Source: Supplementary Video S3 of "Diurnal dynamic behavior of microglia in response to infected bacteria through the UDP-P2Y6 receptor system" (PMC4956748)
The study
The authors use two-photon imaging through a cranial window in living, anaesthetised mice to film microglia in the somatosensory cortex after focal injection of ATP or bacteria, and compare two times of day: ZT2 (light, sleeping phase) and ZT14 (dark, waking phase).

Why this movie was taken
It is the recording for live Porphyromonas gingivalis, a periodontal pathogen, at ZT2; companion movies show ATP and the ZT14 condition. The mice are CX3CR1+/GFP, so microglia are green. Bacteria (3.6 × 10^5 CFU/ml) in artificial cerebrospinal fluid with 0.5% rhodamine-dextran (red) were injected 50–100 µm deep through a glass capillary with a 3–6 µm tip; red marks the injected solution. Single panel. Each frame is a z-projection of a stack taken in 1 µm steps from 15 µm above to 15 µm below the capillary tip. Stacks were taken every 5 min for 40 min, matching the 9 frames. No clock or scale bar is printed.

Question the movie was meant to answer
How do microglia and their processes behave over time around a focal injection of P. gingivalis at ZT2?

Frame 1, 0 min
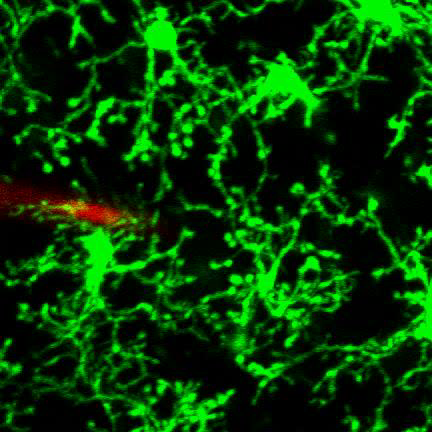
Microglia, the brain's resident immune cells, tile this patch of mouse cortex, each holding its own territory with a small soma and a branched arbor. In the living brain, such cells are known to keep their somata nearly still while their fine processes continually extend and retract to sample the tissue. When damaged cells release ATP, P2Y12 receptors steer nearby processes toward the source; bacterial products are sensed through other routes, such as Toll-like receptors. The experiment asks whether live *P. gingivalis*, delivered in the sleeping phase, draws processes in the same way, bearing in mind that the capillary and fluid are themselves a small injury.

At this first time point the microglia are still ramified and spread across the field, with no closed ring of processes around the tip. Rhodamine-dextran is confined to the capillary and a faint halo at its tip, and it reports the injected fluid, not the bacteria. One soma lies right beside the capillary, and its fine processes run up to and along it; overlap there may be only projection through 30 µm. Many branches, including those of the cell across the capillary, end in bulbs. These could be ordinary surveying tips or an early reaction to insertion, which one frame cannot settle.

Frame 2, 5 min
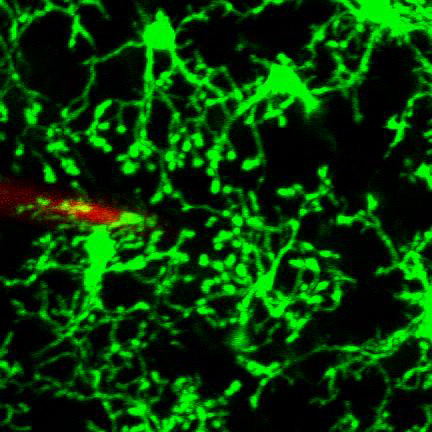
The microglia are now directing their processes toward the injection site while their somata stay put. Several cells around the capillary show more and larger bulbous endings on their tip-facing branches. Those of the cells across the capillary have edged closer, and the cell ahead of the tip has a new cluster on its near side, which remodels about twice as much as its far side. GFP in the cell beside the capillary rises only on its tip side. Branches facing away are not simply idle: the round-bodied cell across the capillary has already lost many fine far-side twigs. Growth toward the tip with loss behind looks directional rather than like ordinary surveying, and it favours reading the earlier bulbs as an early reaction.

The fastest response is at the capillary mouth, where a compact GFP-rich mass has formed, probably from processes of the adjacent cell. Elsewhere, one long thin branch now ends in a thick bulb and its distal stretch has faded, perhaps by retraction.

In other work ATP makes processes extend with bulbous tips through P2Y12 [PMC7769883], and process extension toward injected *P. gingivalis* has been attributed to UDP and P2Y6 [PMC5603557]. Either would fit, but insertion injury or fluid pressure could also start it. Rhodamine-dextran remains near the tip, and no closed ring has formed.

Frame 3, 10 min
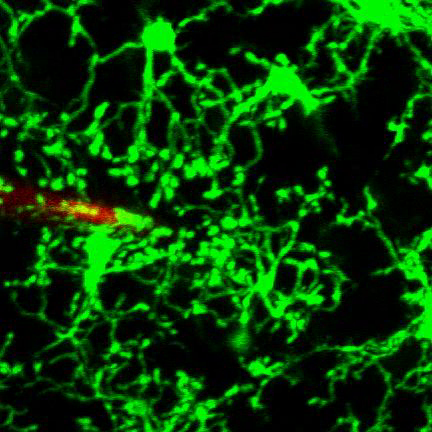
The microglia continue to converge on the injection site by remodelling their arbors, while their somata hold position. At the capillary mouth the GFP-rich mass has grown and pushed forward, abutting the dextran column like a cap. The adjacent cell probably feeds it: its tip-side branches now form a denser, forward-slanting bundle, and some branches on its far side look thinner, as if membrane and cytoplasm were being redeployed.

Across the capillary, neighbouring bulbs have drawn into larger clusters and several sit closer to the dextran. Endings ahead of the tip are also more crowded, though a gap remains on both fronts. Bulbs have also advanced toward the shaft, so the attractant may arise along the insertion track as well as at the mouth, which keeps injury-released ATP a strong candidate beside bacterial cues. More distant arbors change little, consistent with a local signal. GFP overlapping the dextran could be processes above or below the glass, so it does not show engulfment.

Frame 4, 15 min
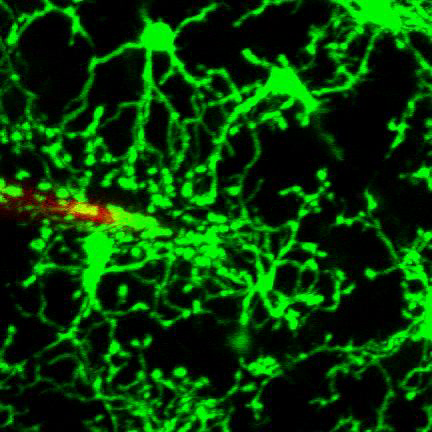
The microglia are closing in on the capillary mouth from several sides, and processes from different cells are now close to meeting there. The GFP-rich cap has lengthened forward, while the endings ahead of the tip have drawn back toward it and condensed into a dense band, so that gap is nearly bridged. Whether the two fronts touch cannot be judged in projection.

The cells across the capillary have advanced their bulbs toward the tip, and along the shaft some now border the dextran. Behind them the stalks look barer, with fewer bulbs midway, so the front is probably built partly by shifting membrane and cytoplasm forward along existing branches. Their somata remain in place.

Farther out, some arbors beyond the adjacent cell carry rounder, larger endings on their tip-facing side, perhaps because the cue is spreading or being relayed. This softens the earlier picture of a strictly local response. A narrower gap persists across the capillary, so the encirclement is incomplete.

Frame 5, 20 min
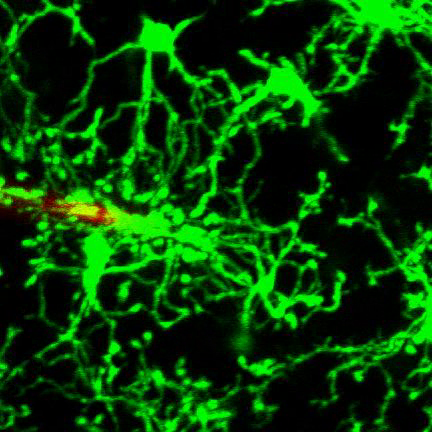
The microglia are now consolidating their processes into a nearly continuous barrier at the capillary mouth. The cap has thickened and lengthened, while the separate bulbs ahead of it have packed into a few broad masses, leaving little visible gap. These are probably endings pressed together; a projection cannot show whether membranes touch, and nothing here suggests cell fusion.

The cells across the capillary have closed much of their remaining gap. Their bulbs now abut the cap and the shaft, leaving slender, fairly bare stalks behind. The cell ahead of the tip sends smoother, straighter branches into the mass and has lost some side endings, which supports redeployment of existing arbor. One cell across the capillary also shortens a branch on its far side, yet its neighbour lengthens one pointing away, so some surveying may continue.

The somata remain in place, so this is still process chemotaxis rather than migration. Such barriers can confine injury elsewhere; containment of bacteria is not shown here.

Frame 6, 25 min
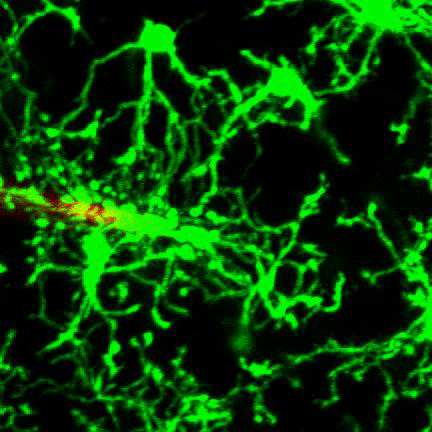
The microglia are now compacting the barrier more than extending it at the capillary mouth, while recruitment continues along the shaft. In the cap, bulbs that stood apart at its edge have merged into a smoother, denser mass. A narrow waist now joins it to the mass ahead, where only a thin bridge was visible 5 min ago. Arriving endings probably flatten and pack against one another as they reach the source.

Along the shaft, the cells across the capillary have moved their bulbs inward. Many are now smaller endings crowded against the dextran, and the zone they left is emptier. The attractant therefore still seems to act along the insertion track, which again fits injury-released ATP without excluding bacterial cues.

One of these cells has reduced a thick branch on its far side to a faint thread, and its neighbour's slender mid-field branch has faded. Both probably reflect retraction, supporting redeployment, though a branch could also leave the imaged depth. Somata remain in place, and distant arbors show only modest remodelling.

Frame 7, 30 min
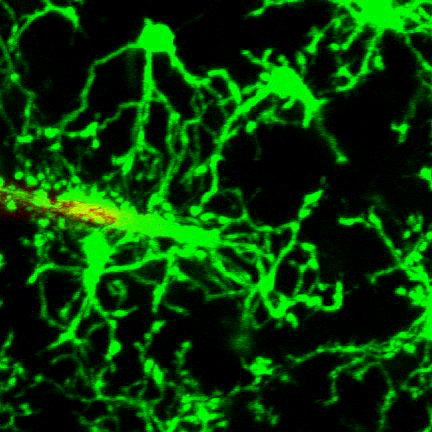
The microglia are now thickening the narrow join between the cap and the mass ahead of it, so the two form one solid sheath, and they are filling in that barrier back along the shaft. On the side facing the cells across the capillary, bulbs that were separate 5 min ago have packed into a dense band against the dextran, and the strip behind them has emptied further. Scattered bulbs had reached parts of the shaft by 10–15 min, so it is the filling-in, not the first arrival, that runs from the mouth backward. The mouth may hold the stronger cue, or the rear may simply have fewer responsive endings close by. More GFP overlaps the dextran, which fits processes spreading over the glass, though projection still cannot show uptake.

The adjacent cell keeps its soma in place but has lost the hooked end of a branch pointing away from the tip, and another far-side branch has thinned, again favouring redeployment. Below its soma, a GFP clump now looks like a small ring; this could be a curled process or a phagocytic cup, but no cargo is visible. One cell across the capillary sprouts short tips on its far side, so surveying apparently persists alongside the directed response.

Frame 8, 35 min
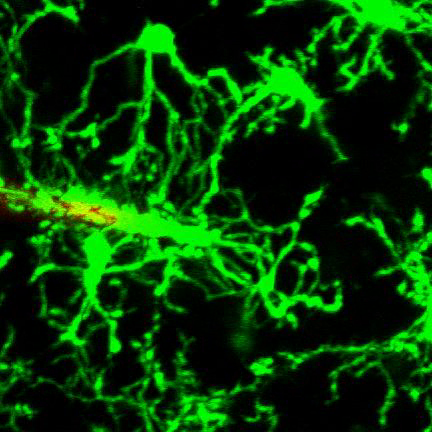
The microglia are finishing the sheath along the rear shaft, while the barrier at the capillary mouth has nearly stopped growing. Scattered bulbs of the cells across the capillary have largely disappeared from the strip beside the rear shaft, where the GFP-rich border is now more continuous. They probably pressed into it. On the adjacent cell's side, bulbs behind its soma also sit closer to the dextran, so that flank is closing later and remains patchy. At the mouth the mass only smooths and tightens, as expected if endings have reached their target or the cue is weakening.

The adjacent cell's soma stays put, while a branch ending pointing away from the mouth has shortened toward the barrier. The small ring below its soma has opened into a short bar and faint arcs, favouring a transient curled process over a phagocytic cup. Farther out, several bulbs have given way to slender, forked tips, so surveying probably continues there.

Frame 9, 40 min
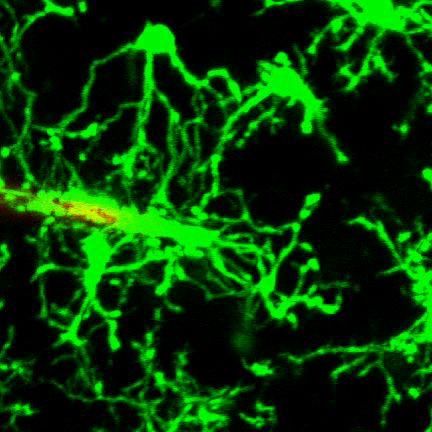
The microglia are now mostly maintaining the sheath. The cap at the capillary mouth keeps almost the same outline, and only over the rear shaft is GFP still clearly accumulating. The adjacent cell's rear flank remains patchy, although some outlying bulbs there have faded. The plateau at the mouth is expected if most responsive endings have arrived or the cue is waning.

Remodelling continues away from the capillary. The right-hand cell across it has replaced many of its spiky far-side sprouts with a round bulb and stubby folds, while a trailing branch has changed from a flared tip to a bulb. Those sprouts were therefore short-lived, as in surveying. The cell ahead of the tip has lost the upturned end of its hooked branch, yet a thin process now extends outward nearby, so retraction and probing coexist.

Across 40 min, the somata around the capillary shifted by less than a fifth of a soma width while their processes covered much of the injection site. The dextran in the capillary kept its brightness and outline as GFP built up over it, so nothing suggests that cells carried the fluid away. Without a vehicle-only comparison, this movie cannot separate bacterial cues from injury-released nucleotides, nor show bacterial killing or uptake.

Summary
Microglia normally hold their somata still while their fine processes sample the tissue. A local cue can bias that motility into directed growth, and here it did so without visible soma migration. At 0 min the cells were ramified, with no ring around the capillary. By 5–10 min their tip-facing branches bore crowded bulbs, and a GFP-rich cap had formed at the mouth, probably fed by the adjacent cell. By 15–20 min endings from several directions had condensed there and nearly closed the gap ahead of the tip. A thin bridge joined the two masses at about 20 min, and by 30 min it had thickened into one solid sheath. GFP signal around the tip roughly tripled in the first 20–25 min and then levelled off. From 35 to 40 min the mouth barely changed while the rear shaft kept filling in, and the adjacent cell's flank stayed patchy. Far-side twigs were being lost by 5 min and larger branches later, while GFP over the whole field stayed within about 10% of its starting level. This suggests that cells mainly redeployed existing membrane and cytoplasm, though bright areas are saturated. ATP sensing through P2Y12 would fit the speed and the bulbous tips [PMC7769883]; the response to *P. gingivalis* has been attributed to UDP and P2Y6 [PMC5603557]. The movie tests neither.

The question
The movie answers the descriptive question clearly for this one recording. Around live *P. gingivalis* injected at ZT2, microglia send processes to the site within 5–10 min, crowd around the mouth and begin to join there by 20 min, form a solid sheath by 30 min and largely maintain it at 40 min. Somata hold position, and surveying-like changes persist farther out.

It only partly answers why. Dextran marks the fluid rather than the bacteria, and there is no vehicle-only comparison here, so bacterial cues, nucleotides and capillary injury remain unseparated. One companion recording, probably the ZT14 injection, shows a much weaker build-up around a similar capillary, so inserting glass does not always draw such a response. Single recordings cannot establish a time-of-day effect, and this one does not show bacterial uptake or killing.

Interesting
1. The barrier fills in at and ahead of the mouth first, by about 20 min, and over most of the rear shaft only by about 33 min. First arrivals are less ordered, since bulbs reach parts of the shaft by 10–15 min. The cue may be strongest at the mouth, or the rear may have fewer responsive endings nearby. ATP and UDP sensors, with vehicle-only and no-injection capillaries, could separate these.

2. The round-bodied cell across the capillary loses far-side twigs from 5 min and its last large far-side branch between 20 and 30 min, while its capillary-facing stalks persist. This may be whole-cell polarisation drawing on a limited pool of membrane. I am moderately sure, since a branch could leave the imaged depth. Sparse membrane labelling with deeper, faster stacks could measure each cell's volume and branch length.

3. Its neighbour keeps an outward branch from 20 to 40 min while its other branches join the response, and the cell at the far right edge stays largely unpolarised. Branches may decide locally, within a limited cue radius. This is tentative; uncaging ATP or UDP beside single branches, with and without P2Y12 or P2Y6 block, would test it.

